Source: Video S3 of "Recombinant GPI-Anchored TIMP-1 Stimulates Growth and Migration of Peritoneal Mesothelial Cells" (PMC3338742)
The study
The authors add a GPI anchor to human TIMP-1, an inhibitor of matrix metalloproteinases, so that the protein inserts into cell membranes. They apply it to cultured primary human mesothelial cells, isolated from omental tissue of surgical patients, and test its effects on cell behaviour, including in an in vitro wound model.

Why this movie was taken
It is one of five movies of the wound assay (medium, vehicle, control rTIMP-1 at 14 ng/ml, TIMP-1-GPI at 7 and at 14 ng/ml). This one is the control with recombinant human TIMP-1 without the anchor, 14 ng/ml. Cells were grown in the two reservoirs of a culture insert with a 500 µm separating wall; removing the insert left a cell-free gap. Single panel, transmitted light, greyscale, no fluorescent marker, 37°C with CO2. The printed clock runs from about 0 to 23 h; the paper gives the imaging interval as both 10 min and 7 min. Scale bar 100 µm. The two white lines are not explained; they probably mark the starting gap edges.

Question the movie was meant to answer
How do the cells and the gap between them change over about a day with control rhTIMP-1?

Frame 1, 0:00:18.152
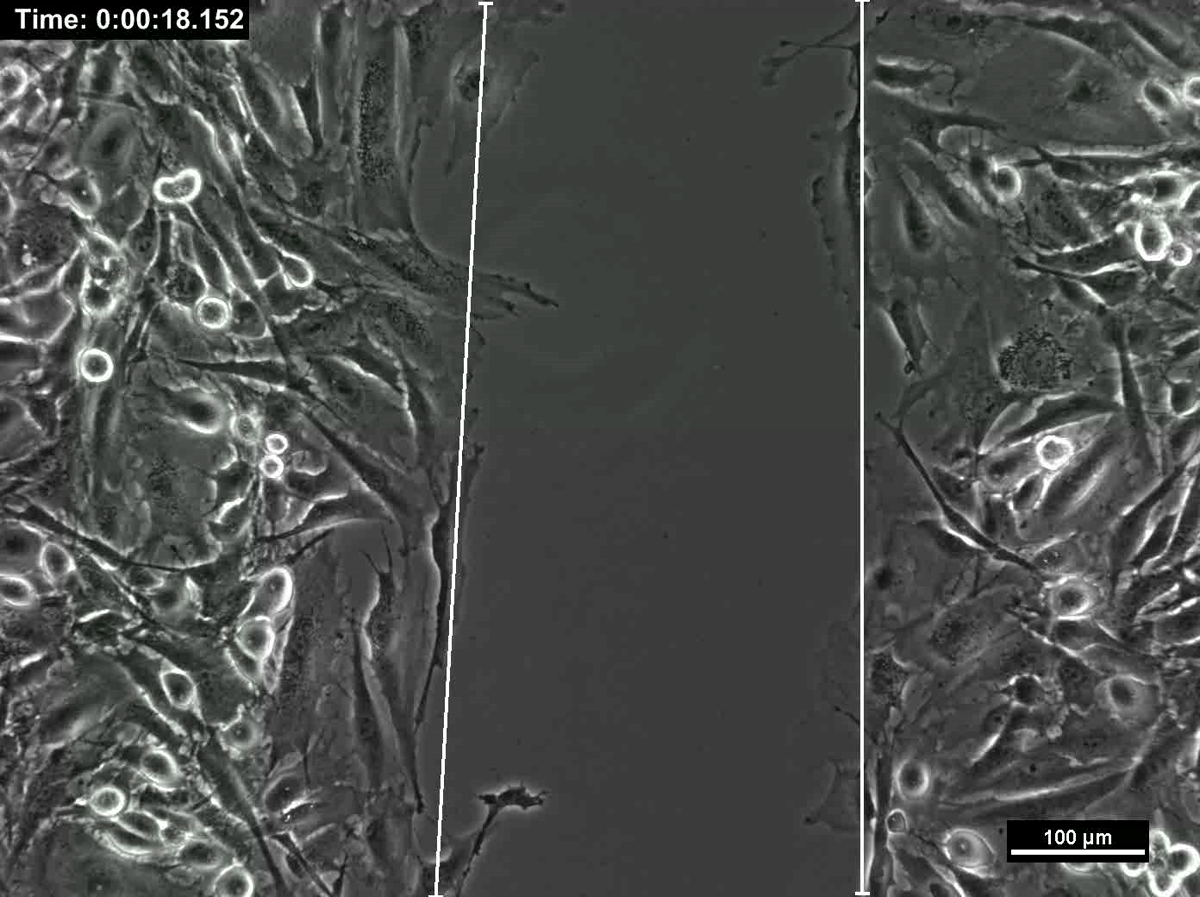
Two sheets of primary human mesothelial cells face each other across a bare strip, where they will either migrate in and reseal it or fail to. In the peritoneum these flat cells form a thin lining, and after injury cells at a free edge lose contact with neighbours on one side, extend Rac- and actin-driven lamellipodia and crawl in, with division able to supply more cells. Matrix metalloproteinases can assist by cutting matrix and surface proteins. TIMP-1 inhibits many of them, though it is a poor inhibitor of the membrane-bound MT1-MMP [PMC6359047], and without the GPI anchor it stays mostly soluble, so this control tests what the same dose does when it is not inserted into membranes.

The sheets are dense and mixed: broad, thin cells with granules around the nucleus lie among many spindle-shaped ones, perhaps partly mesenchymal in character, as cultured mesothelial cells often become. Scattered bright, round cells are weakly attached, dividing or dying; one frame cannot say which. Lifting an insert should leave the edge largely uncrushed, and edge cells already send thin lamellae and pointed processes past the lines: a spindle-shaped bundle reaches about 65 µm in, and a slender process at each margin 75–80 µm. The gap measures roughly 300 µm, less than the 500 µm wall and the 480–560 µm of the companion wells, so cells may have spread inward before imaging. Its centre is still empty.

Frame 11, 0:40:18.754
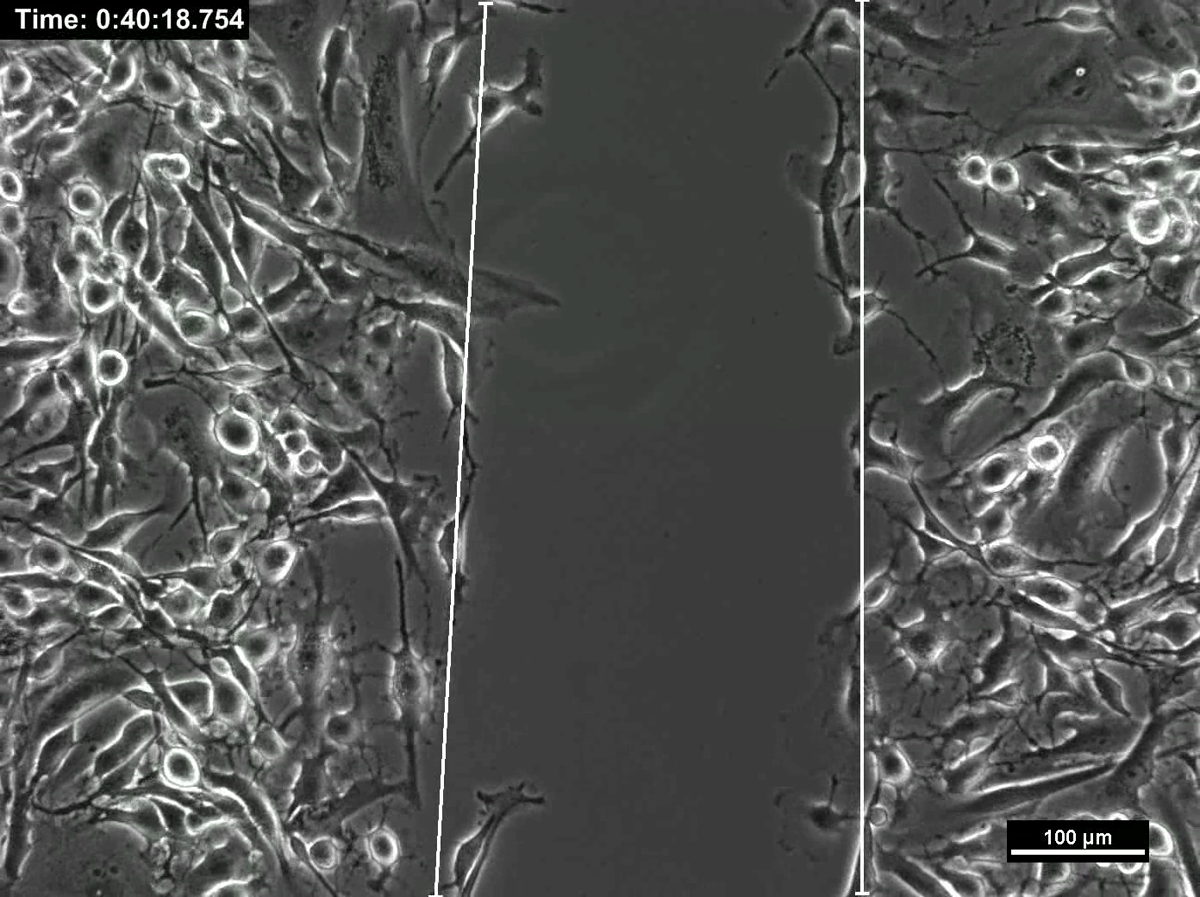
Both sheets are contracting instead of advancing. Within 10 minutes the thin cells start to draw in their margins, and by 40 minutes many that were broad and flat have become narrow, branched or rounded, with bare patches opening between them well behind the edges. The fine, branched threads left around them look like retraction fibres, membrane still held at old adhesion sites while the cell body pulls away.

Probably actomyosin tension, driven by Rho, is outpulling adhesions to the substrate and to neighbours. The medium and vehicle wells contract over the same 40 minutes, so soluble TIMP-1 is not needed for it; the two TIMP-1-GPI wells do not. A change of medium, temperature or pH at the start could be the trigger, if the anchored protein protects cells from it or those wells were handled differently. Brighter rims fit thicker cells, and do not by themselves mean death.

At the edges, broad lamellae shrink to compact processes, the leading spindle bundle holds its position, and the gap stays open. One bright, round cell in the sheet opposite that bundle gains a round partner by 0:20, but the partner is a flat neighbour that rounded up against it, not a daughter.

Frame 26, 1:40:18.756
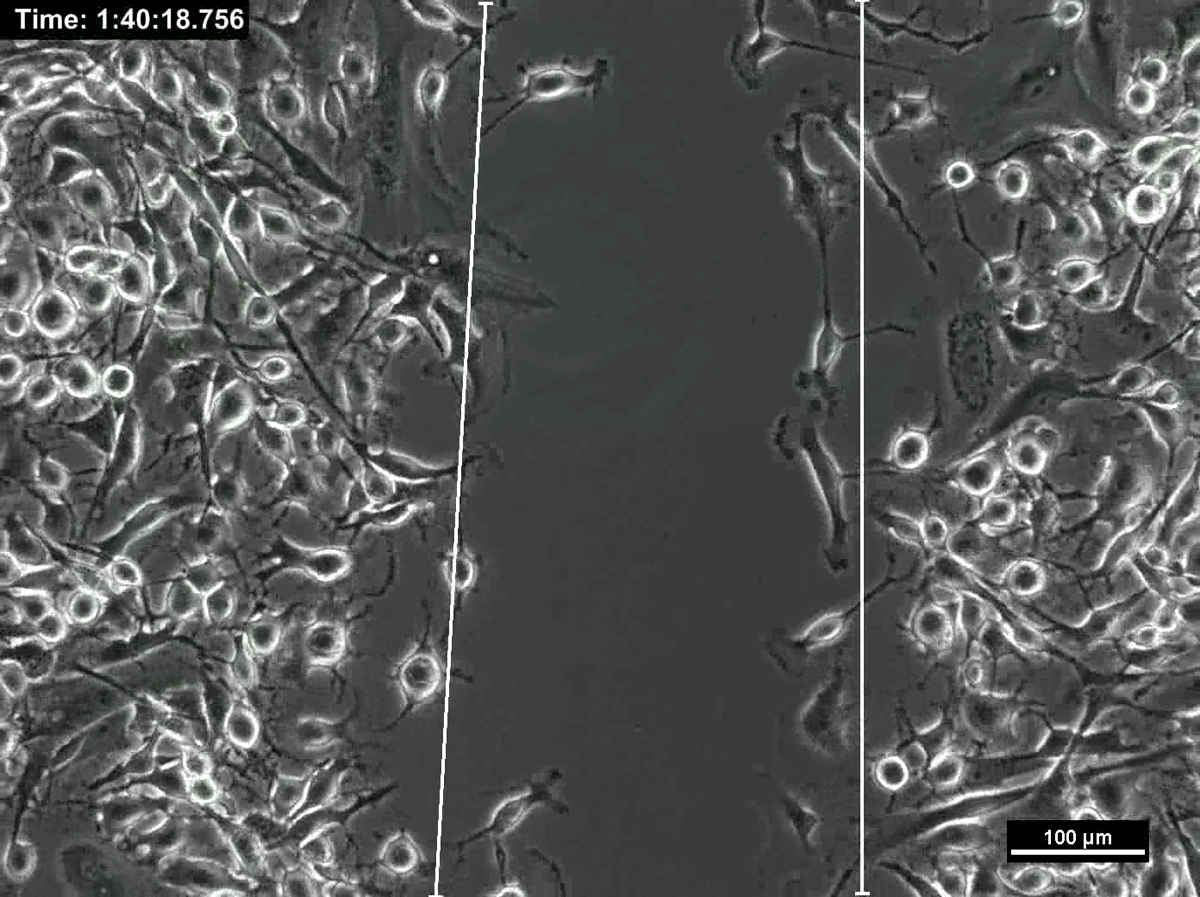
Contraction deepens inside both sheets, while cells at the free edges polarise and begin crawling into the gap. A star-shaped cell behind the edge rounds up within about 20 minutes, and a long spindle cell at the opposite margin does so more gradually. Both keep thin fibres radiating to the substrate, so they are still anchored, probably because contractile tension exceeds what their adhesions can hold.

Several edge cells instead spread a ruffled, fan-like front toward the bare area and trail a thin tail, the layout of Rac-driven protrusion in front and contraction behind. The fastest advances roughly 40–50 µm in the hour; others gain less, and the spindle bundle barely moves. They go as loosely linked individuals, leaving openings behind them, so weakened neighbour contacts may be freeing them. Soluble TIMP-1 is not preventing this start, and cells in the medium and vehicle wells begin entering their gaps over the same period.

The two round neighbours in the opposite sheet have moved apart and stay rounded, as contraction without division would leave them.

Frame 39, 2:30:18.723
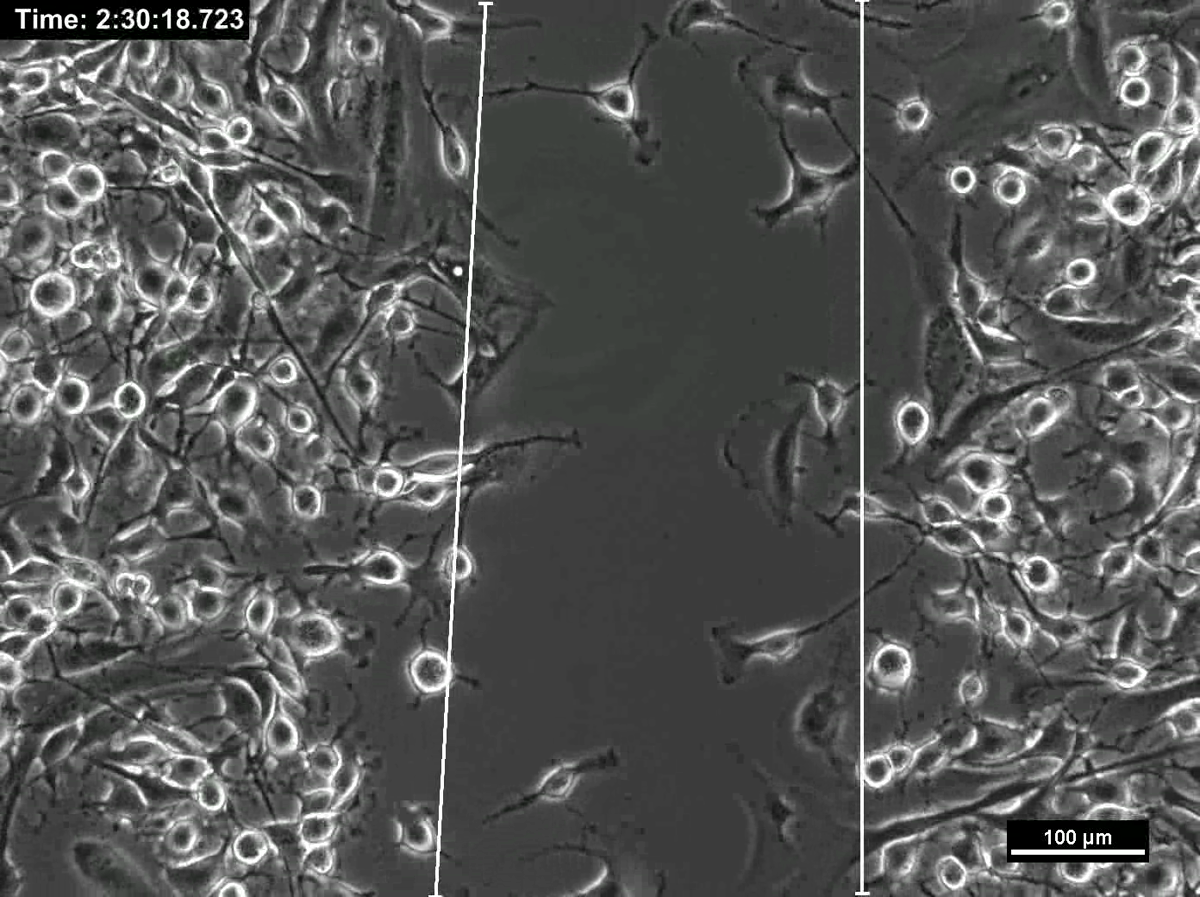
Edge cells are now rebuilding their fronts to face the bare strip, a sign that migration is taking over at the margins while the sheets behind stay contracted. The clearest case is a spindle cell lying along one margin: it spreads a broad lamella sideways into the gap by about 2:00, then shortens into a crescent behind it. Actin-driven protrusion has probably moved from its ends to its free flank, where no neighbour inhibits it.

Other leaders gain roughly 40–50 µm, dragging long tails still fixed to the substrate or sheet. One replaces its single front with two diverging arms, so its direction is unsettled. A thin tether between two opposite-margin cells fades to a faint thread at 2:10 and parts by 2:20, consistent with separate movement. The spindle bundle's tip still holds, but a thin veil spreads beside it, and a neighbouring process extends further in.

Inside the sheets, more cells round up. The two round neighbours noted earlier stay round and apart, so contraction there is not yet relaxing.

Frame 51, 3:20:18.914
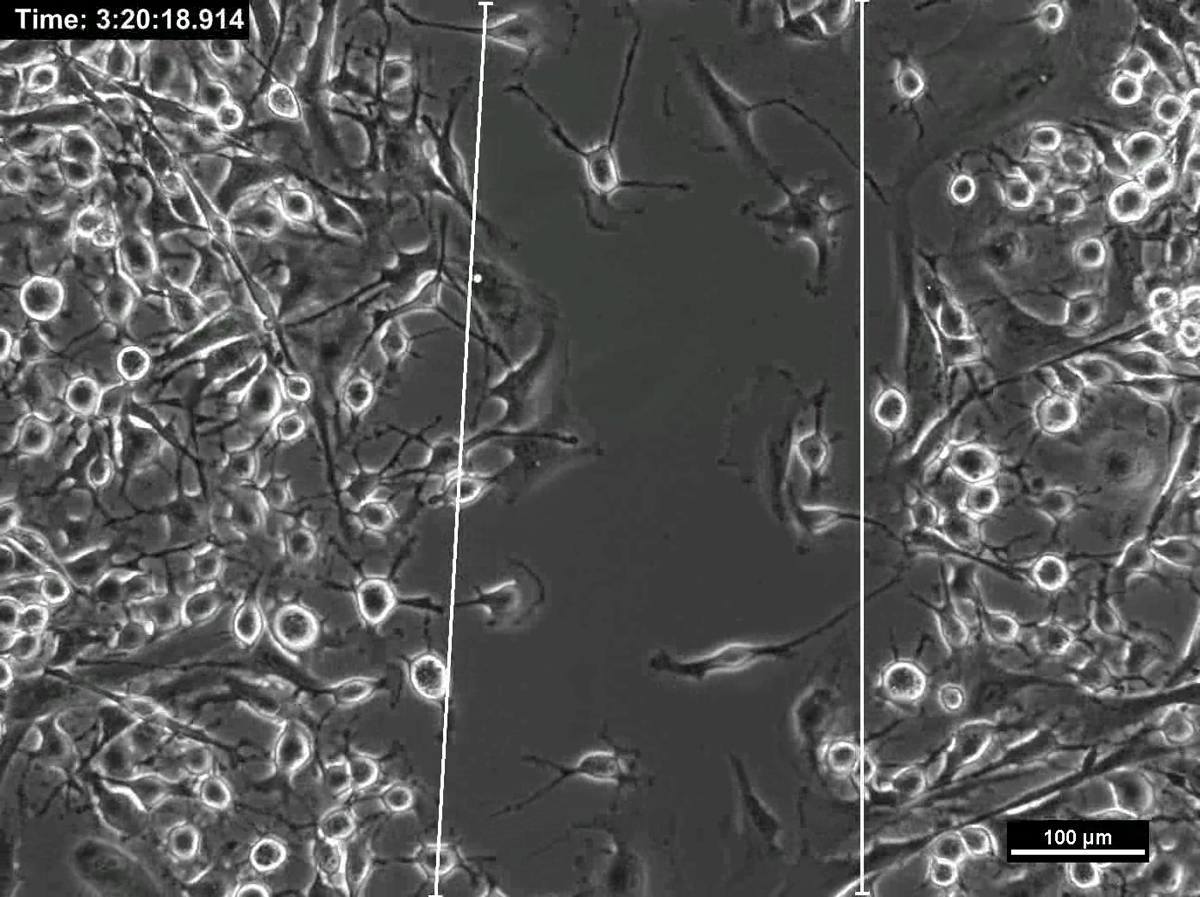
A rounded cell at one margin respreads and migrates, so rounding is reversible in at least this case and need not mean death. It sits compact on the edge until about 2:50, then pushes into the gap and by 3:20 carries a smooth, fan-shaped lamella with a thin tail behind. Probably fresh actin polymerisation and new adhesions on its free side have overcome cortical tension. Its neighbour just behind stays round, so recovery is local.

The lone leader from the opposite margin gains about 45–50 µm, roughly 1 µm/min, while its broad front narrows to a point. Elsewhere speed does not mean closure: a branched cell travels a similar distance along the gap, trailing two long arms, and another's front breaks into several short processes. The spindle bundle's tip still holds as the veil beside it widens.

Deep in the sheets most cells remain contracted, though a few broad, flat cells are now clearer in one sheet, perhaps early respreading.

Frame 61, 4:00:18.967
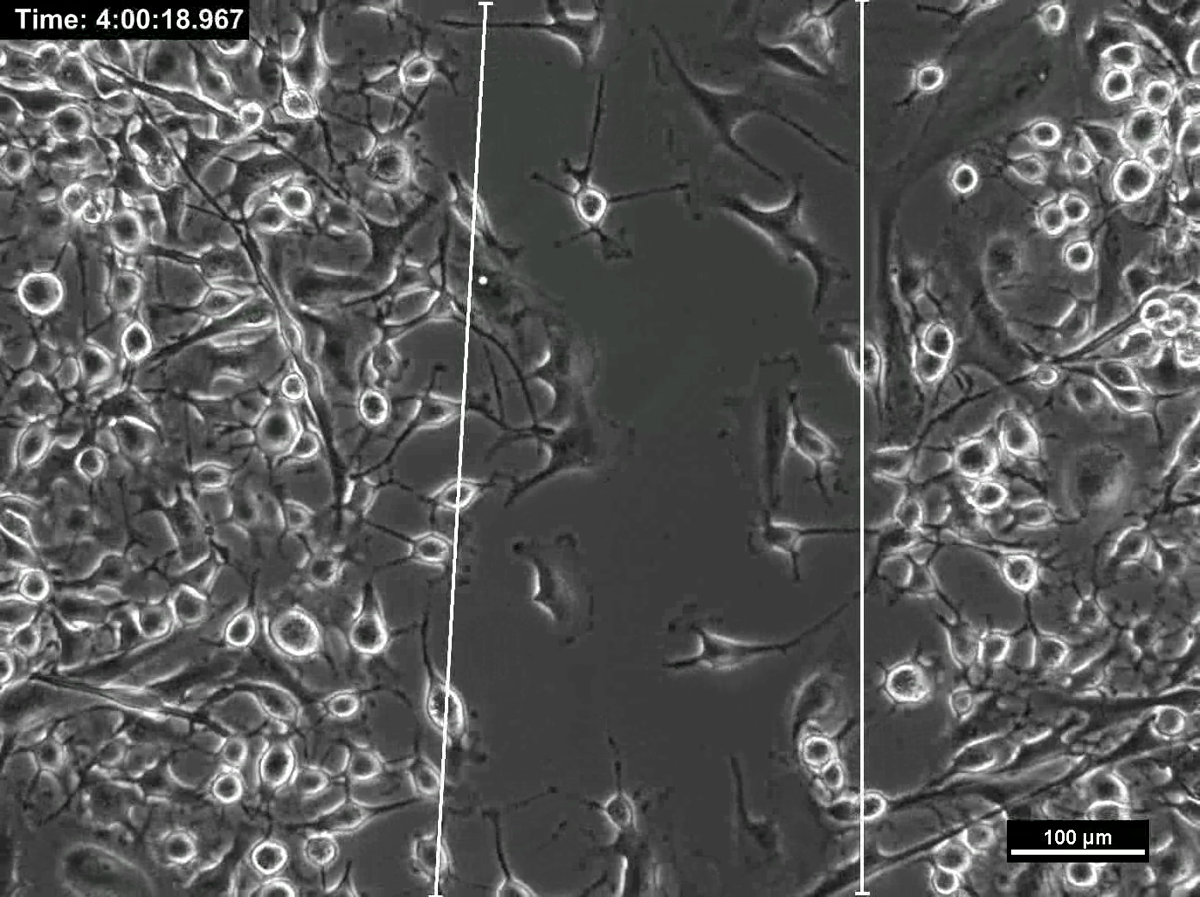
The edge cells keep switching between spreading and contracting, so crawling into the gap is not yet steady closure. The previously rounded leader sheds its thin tail by 3:30 and gains roughly 40 µm as a separate cell with a broad, uneven front. Rear release probably removed the drag, so its traction could carry the body forward. Another round cell at the same margin now stretches into a spindle with long processes, a second case of recovery.

The lone opposite leader stalls: its pointed front splits into short branches while its long tail still holds. The branched cell in the gap rounds its body between anchored arms, so contraction is not confined to crowded cells. A round cell also shifts some 40 µm along the opposite margin, by its own traction or a neighbour's pull.

The veil beside the spindle bundle creeps forward about 20 µm. Deep cells remain mixed: some flatten, others round up.

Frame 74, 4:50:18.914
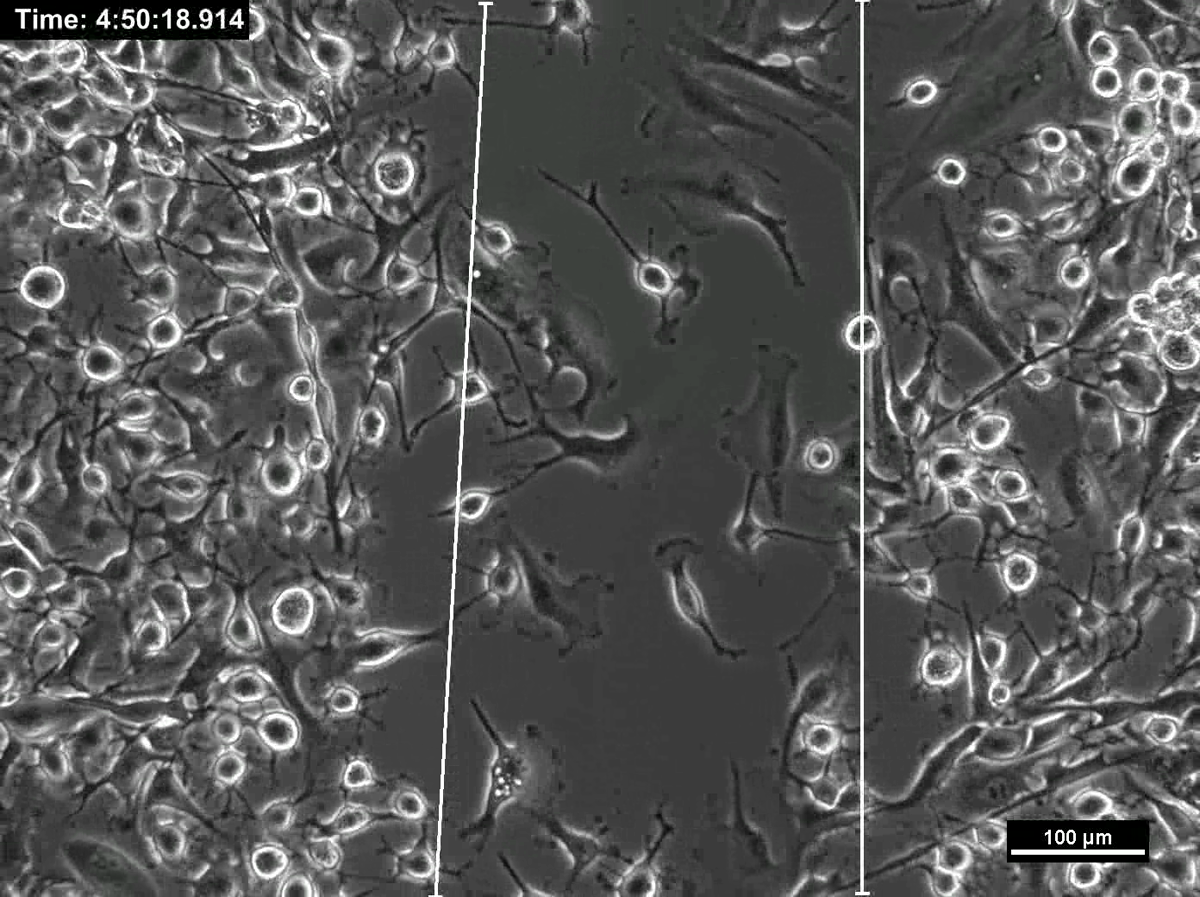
Rounded cells are now being recruited into migration, some from just behind the edge. One teardrop-shaped cell sprouts a process toward the bare strip by about 4:20 and stretches until it reaches the original edge, while the large round cell beside it stays round. A marginal cell rounds up by 4:10, then flattens within about 10 minutes and moves roughly 40 µm in, spreading a veil gapward; refractile vesicles cluster in its body, perhaps lipid droplets or vacuoles. Contraction and spreading therefore alternate cell by cell, probably as the local Rho–Rac balance shifts.

The lone opposite leader frees its long tail by about 4:40, leaving a thread on the substrate, but swings its fan-shaped front along the gap. The branched cell is not stuck: it moves about 70 µm behind a small new lamella, dragging one long arm. The earlier fast leader barely advances, and a rounded follower catches up with it.

Departures leave a bare patch behind that margin, so cells are dispersing into the gap more than sealing it.

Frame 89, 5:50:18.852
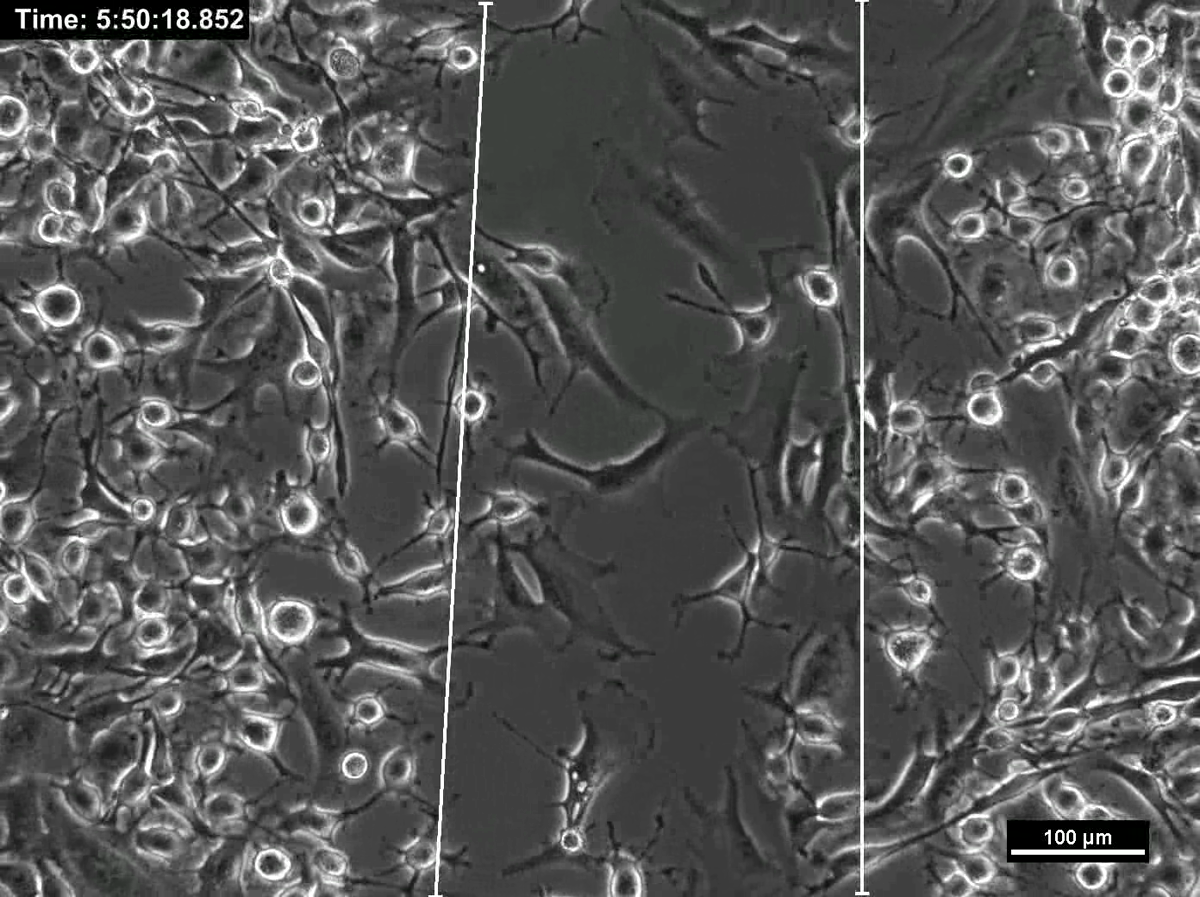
Cells from the two margins now come within reach of each other in mid-gap, so a first narrow bridge is forming. A crescent-shaped leader extends its front about 50 µm, while a long cell beside it stretches to join it; by 5:50 their tips appear to touch a process from a flat cell of the opposite margin. Overlap or a true cadherin junction cannot be told apart here.

The lone opposite leader reverses instead: it moves back toward a star-shaped cell near its own margin and by about 5:20 abuts it, extending several arms. Without neighbours its direction is probably only weakly fixed. The branched cell moves about 90 µm toward the same margin, roughly 1.5 µm/min and the fastest here, and shortens its long arm.

Recovery reaches deeper: a large, granular round cell behind the first margin flattens into a polygon, and a round cell at the other becomes a spindle. Another shifts about 40 µm while still round. Bare patches persist inside the sheets.

